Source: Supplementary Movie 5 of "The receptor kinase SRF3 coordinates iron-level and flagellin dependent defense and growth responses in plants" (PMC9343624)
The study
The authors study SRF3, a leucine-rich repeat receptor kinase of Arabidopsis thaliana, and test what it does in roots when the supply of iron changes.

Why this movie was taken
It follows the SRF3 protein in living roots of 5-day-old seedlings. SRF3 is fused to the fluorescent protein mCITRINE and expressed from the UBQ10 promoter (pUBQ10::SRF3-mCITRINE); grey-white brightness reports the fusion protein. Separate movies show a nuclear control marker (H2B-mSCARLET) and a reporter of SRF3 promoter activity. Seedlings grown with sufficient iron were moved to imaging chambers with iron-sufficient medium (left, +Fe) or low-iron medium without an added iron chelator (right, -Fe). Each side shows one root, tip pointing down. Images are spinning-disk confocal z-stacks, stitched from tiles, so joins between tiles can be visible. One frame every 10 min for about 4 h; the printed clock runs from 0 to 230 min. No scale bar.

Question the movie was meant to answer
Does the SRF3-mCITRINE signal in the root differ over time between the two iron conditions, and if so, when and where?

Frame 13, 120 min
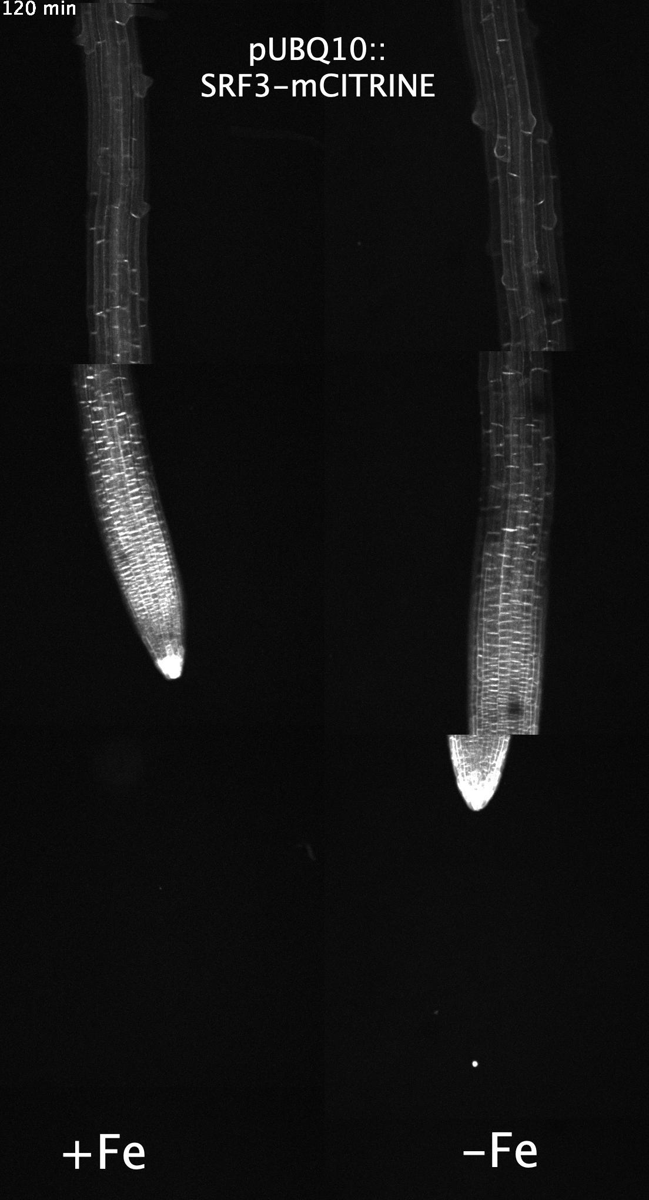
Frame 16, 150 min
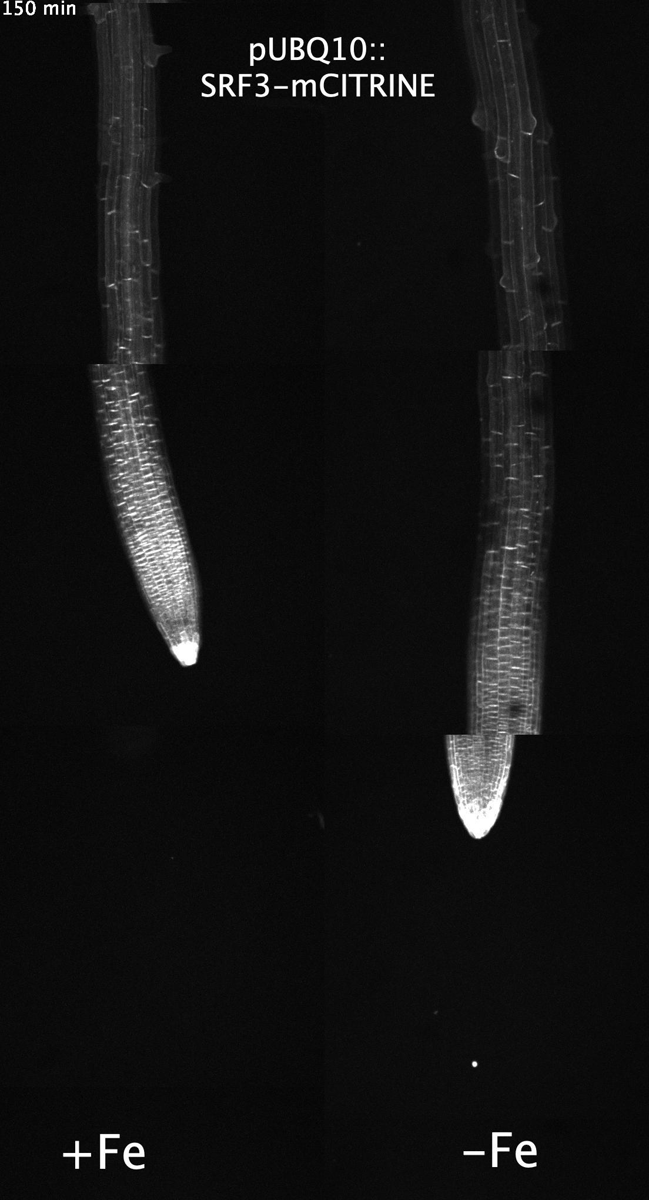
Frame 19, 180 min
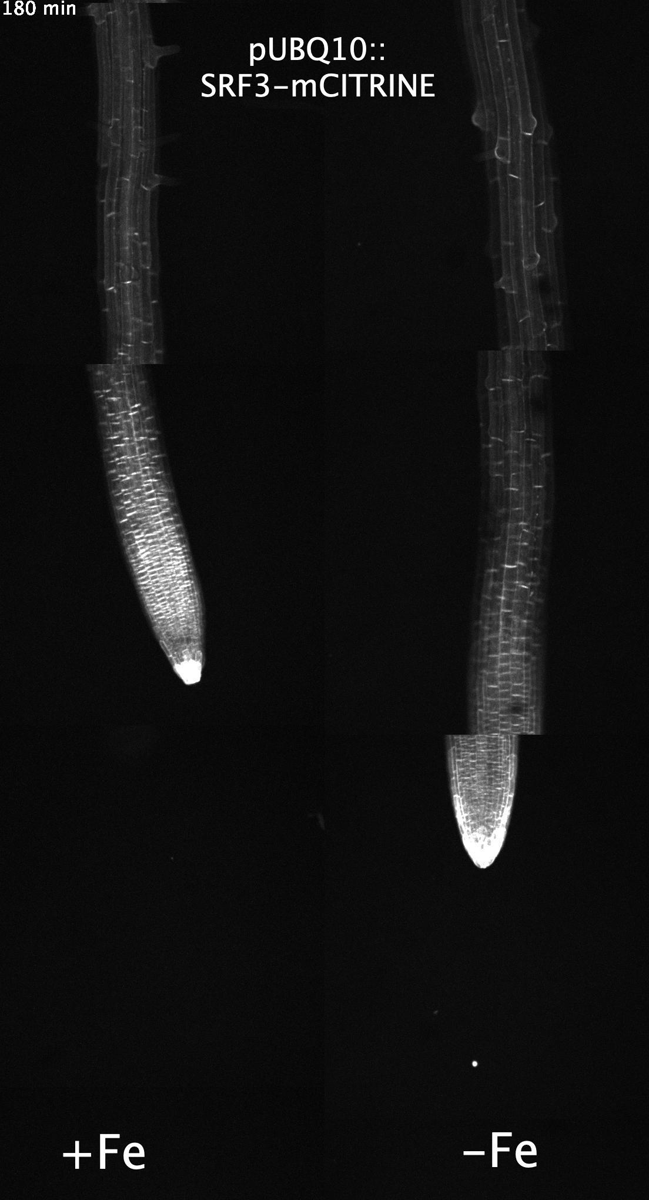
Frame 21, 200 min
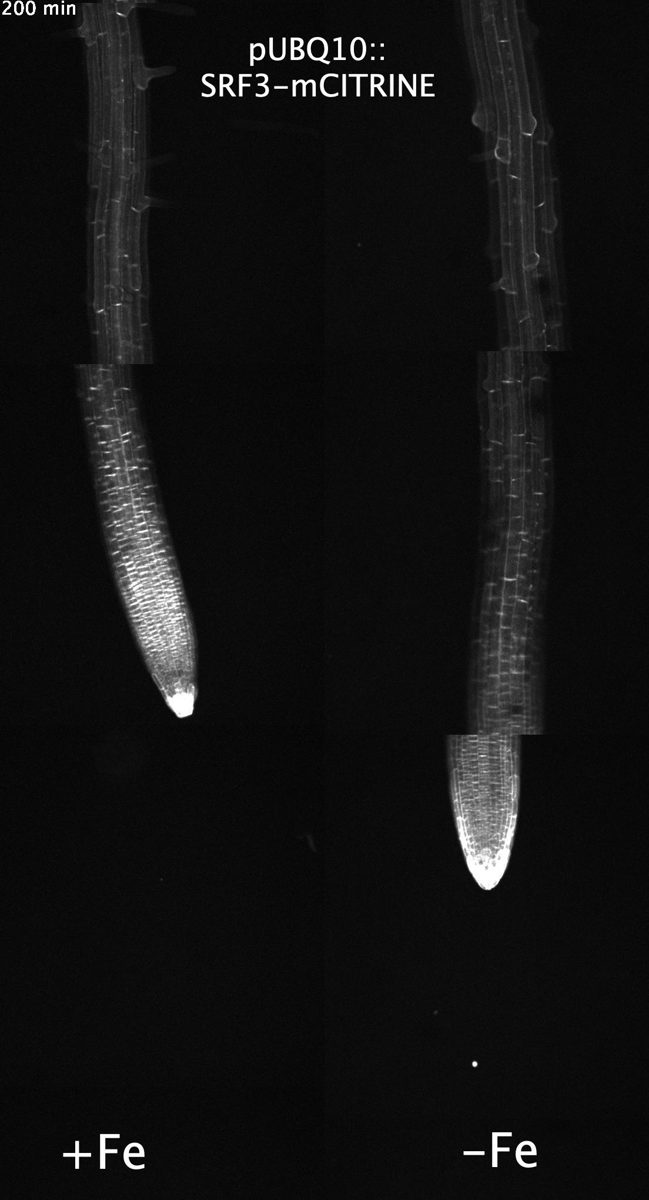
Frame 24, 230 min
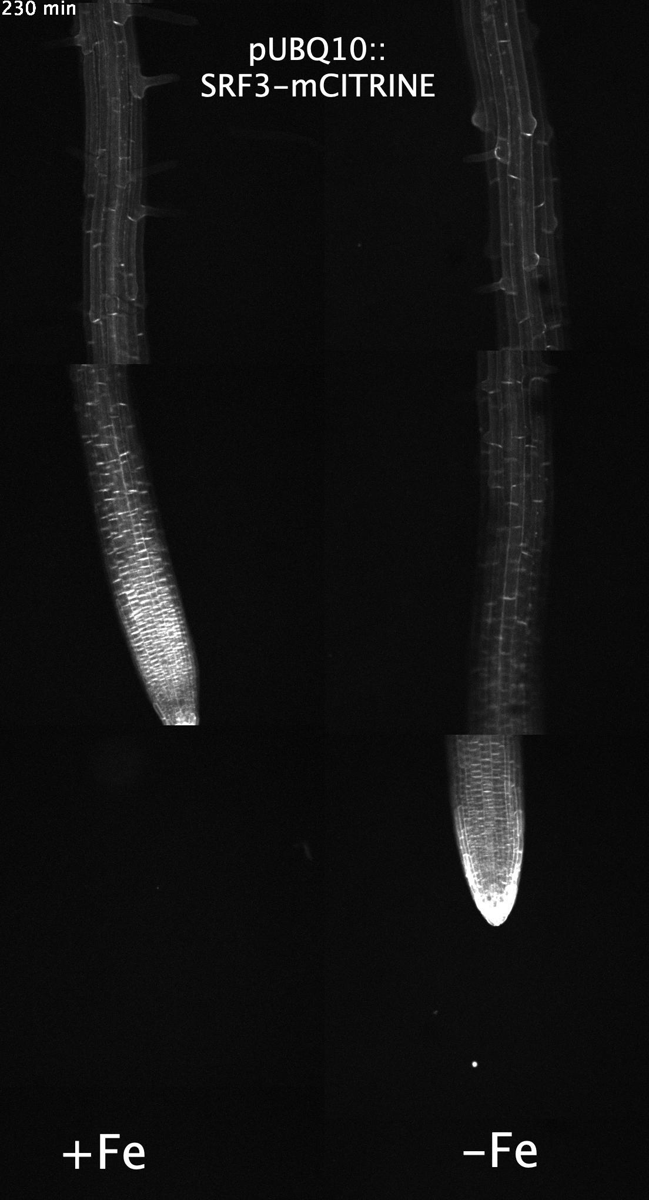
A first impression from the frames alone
Late, steep fall of SRF3-mCITRINE in elongating −Fe cells after more than two hours of ordinary fading. Seen: until about 150 min the −Fe elongation zone fades no more than the control. It then drops to about half of its start by 200 min and about a third by 230 min, while the control keeps nearly three fifths. Known: chelator-induced low ferrous iron is reported to remove SRF3 from elongated epidermal membranes by clathrin-dependent endocytosis within 2 h. Inference: without a chelator, leftover iron may delay the same response until a threshold is crossed, giving a lag followed by a fall. The broad UBQ10 promoter makes transcriptional control less likely. Strong caveats: the affected tissue blurs as it dims, and at 230 min signal steps sharply across the join although the root is continuous, so part of the loss belongs to the tile. Growth also speeds up beforehand, so dilution may contribute. Endocytosis is not visible.

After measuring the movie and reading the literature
Late dimming real, but cause not settled
In the one low-iron root filmed, the glow of an iron-response receptor really does fall faster after about two and a half hours, even after allowing for cell stretching, but a brightness step growing at a picture join suggests much of this is an imaging effect, and the study's 21-root average shows a steady loss with no delay.

What is missing comes first. There is one root per side, no membrane marker in the same cells, and no z-stack or tile overlap. Loss of protein and loss of light cannot be fully separated.

Elongating cells move away from the tip and stretch, so membrane signal per area falls even if no protein is destroyed. I therefore followed cross-walls and multiplied brightness by the stretch of their cell row. The late fall is real in the pixels. At 200-260 px from the tip the -Fe root keeps 0.82 at 150 min, more than +Fe (0.69), then 0.34 against 0.57 at 220 min. After correction, -Fe walls at 280-340 px change by 0.99 per frame up to frame 17 (n=21-24 walls per window), then 0.962 (n=22) and 0.922 (n=17). +Fe walls at 220-290 px stay at 0.986 (n=24, 28). Stretching does not explain the break.

Nor does blur of the walls. At 260-300 px, walls that kept their width fall to 0.48 (n=5), like the whole set, 0.47 (n=19). Across walls, loss follows position (rho -0.81), not widening (rho -0.17). This went against my first reading.

Two things still favour an imaging cause. The brightness step at the lower join grows from 1.16 to 1.92 in frames 16-24, without a matching gradient in the lower tile. And the lower tile is nearly flat at fixed tip distances. The unexplained loss at 260-300 px, 0.59 against 0.98 in control, is about as large as the growth of the step, and it vanishes by 380 px, where stretch suffices. Against this, the step was also 1.5-1.6 in frames 9-12, and nearness to the join cannot be told from nearness to the tip. The tile cause is inferred.

The source paper reports the -Fe loss itself: 21 roots fall almost straight from about 512 to 270, against about 570 to 465 in 18 +Fe roots, different from 50 min. Its figures at 2 h and 4 h and its blot agree that SRF3 falls. It shows no lag, though averaging could hide one. A later paper shows clathrin-dependent removal at 2 h with chelator.

No other movie carries this fusion. The nuclear marker in its one -Fe root also dims near the tip but not at 220-300 px, and tracking there is poor.

Verdict: observation confirmed in 1 of 1 -Fe root. An iron threshold and endocytosis are untested. A tile effect on top of published gradual loss is my best guess, about 55%.

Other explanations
(a) True late speed-up of SRF3 loss in young elongating cells (about 20%). For: survives stretch correction at d 280-340 (n=17-24 walls per window, one root); equal in sharp walls. Against: step at the join; flat lower tile; 21-root mean is straight. Endocytosis and an iron threshold are untested.
(b) Gradual SRF3 loss only, as published, with no true break in this root (about 15%). For: Fig. 2d. Against: -Fe walls at d 280-340 change at 0.99 per frame until f17, then 0.92, so this root does break.
(c) Faster growth and dilution alone (about 7%). Against: corrected values 0.59 and 0.75 at d 260-340 against 0.98 in control.
(d) Bleaching (about 3%). Against: upper tile 24 to 24 in -Fe over frames 16-24; lower tile near flat.

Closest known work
Nearest: PMC9343624 (source, opened): same line, medium and 4 h; reports SRF3 loss in -Fe, gradual from 50 min. Left as new: only the late speed-up in one root, cause unsettled. PMC13666039 (opened in passages): ubiquitination and clathrin-dependent removal of SRF3 in elongated epidermal cells, 2 h ferrozine or flg22; end points, and I found no no-chelator time course of the membrane signal. PMC3630207 (title and opening only): PIN2 turnover by photoconversion, a method that would separate loss from new supply. Searches: checks.

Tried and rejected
My first reading, growth plus wall blur, failed its own tests: sharp walls fall equally and loss does not follow widening, and the late speed-up survives stretch correction. Bandpass contrast as a focus score rises as walls spread apart. Outline edge width partly reports position along the root, since it is blurred behind the meristem at earlier times too. First wall tracking stuck at the join and dirt spot; a rerun printed nothing. Tracks of the set nearest the join give impossible stretch (0.82-0.93) and are not used; +Fe tracks in frames 12-17 fail at a root jump. +Fe upper-tile walls were too irregular (0.55-1.10) to serve as control beyond 300 px. Movie 3 -Fe tip finding jumps.

